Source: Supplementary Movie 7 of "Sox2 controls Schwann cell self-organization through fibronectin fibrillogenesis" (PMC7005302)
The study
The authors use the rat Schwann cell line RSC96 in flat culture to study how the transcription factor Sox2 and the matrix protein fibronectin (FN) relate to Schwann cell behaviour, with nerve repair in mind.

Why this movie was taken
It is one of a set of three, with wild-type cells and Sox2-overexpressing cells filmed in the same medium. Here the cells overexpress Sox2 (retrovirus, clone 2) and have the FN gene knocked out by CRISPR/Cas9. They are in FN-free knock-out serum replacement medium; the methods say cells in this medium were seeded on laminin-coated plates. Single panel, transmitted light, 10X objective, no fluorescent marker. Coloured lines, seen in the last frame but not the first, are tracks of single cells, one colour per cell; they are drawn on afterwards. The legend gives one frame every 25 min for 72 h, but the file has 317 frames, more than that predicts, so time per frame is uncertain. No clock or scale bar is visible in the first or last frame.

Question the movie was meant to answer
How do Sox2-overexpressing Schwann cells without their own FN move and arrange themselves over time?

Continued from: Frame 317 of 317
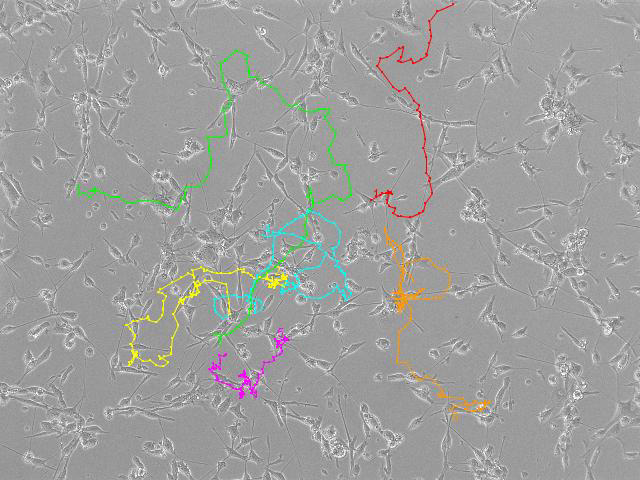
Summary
These Sox2-high Schwann cells, lacking their own fibronectin, behave as a motile network whose links are constantly remade. Times are given as if the file spans 72 h; at 25 min per frame they would be about 1.8 times longer. At frame 1 the cells are sparse spindles in short chains. By frame 21 (about 5 h) migration has replaced most of that arrangement. From frames 44 to 77 (10–17 h) processes bridge groups, and cords form, break or contract into clumps. By frame 130 (29 h) the cells are visibly more numerous, a rough count being about a third higher, at least partly through division: one round cell splits in two between frames 22 and 23. Hubs and cords then interconvert, including at the hub right of centre, which elongates by frame 193 (44 h). Tracks, followed from about then to frame 317, show pauses, runs and reversals, while remodelling of the field slows. At the end many cells sit in compact, rounded clumps. Traction on laminin, actomyosin tension and cell–cell adhesion, perhaps through N-cadherin, probably drive this cycle, but none was measured.

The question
Sox2-overexpressing cells without their own fibronectin move actively but individually: they dwell in groups, run for a while, turn and often double back. They arrange themselves into local cords, hubs and clumps that dissolve or convert into one another, never into a stable, field-wide alignment. Companion films in the same medium sharpen this. Sox2-high cells that keep their fibronectin gene form broad parallel streams; two followed there for most of the tracking period ended 88–94% as far from their start as the path they covered. Here four cells followed for long stretches reached only about 10–30%. Neighbourhood alignment rises from 0.17 to 0.31 in that film and falls from 0.28 to 0.17 in this one (0 is random, 1 is parallel). Wild-type cells mostly stay rounded, in small groups, with little travel. The knock-out therefore removes order and persistence more than motility. This supports a need for the cells' own fibronectin in Sox2-driven alignment, but the aligned culture was far denser, only a few cells are tracked per film, and no film restores fibronectin. The frame interval, and so speed, stays uncertain; all three files have 317 frames.

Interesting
First, some hubs outlast their members. The cell tracked from the hub right of centre leaves, returns and leaves again (frames 233–307) while the hub remains. Hubs may be adhesive exchange sites, or patches of favourable substrate. I am moderately sure of the turnover, from one cell. Sparse nuclear labelling, N-cadherin blocking and laminin staining could test this.

Second, a large cell at the upper-right knot rounds and re-spreads without dividing for about a day. It is round from about frame 76 to 102, elongated near 109, round again by 119, briefly flattened around 141, and sharply rimmed until 181. It then breaks into granular bodies in place, and two broad granular cells part from there by 193. It could be polyploid after failed division, fused, swollen, or holding another cell inside it. I am fairly sure ordinary mitosis is wrong and that it is one cell; its end is open. DNA, membrane and death dyes would help.

Third, the field slows: the pattern's similarity to itself three frames later rises from about 0.45 to 0.67, and compact clumps look commoner at frame 317 than at frame 130. Rising density, weakening laminin grip or declining health could explain this. The companion films also slow, though less, so fibronectin loss need not be the cause. I am fairly confident of the slowing and less so of the clumps, which also occurred earlier. Counting clumps over time, with fresh laminin, medium changes and viability dyes, would test it.

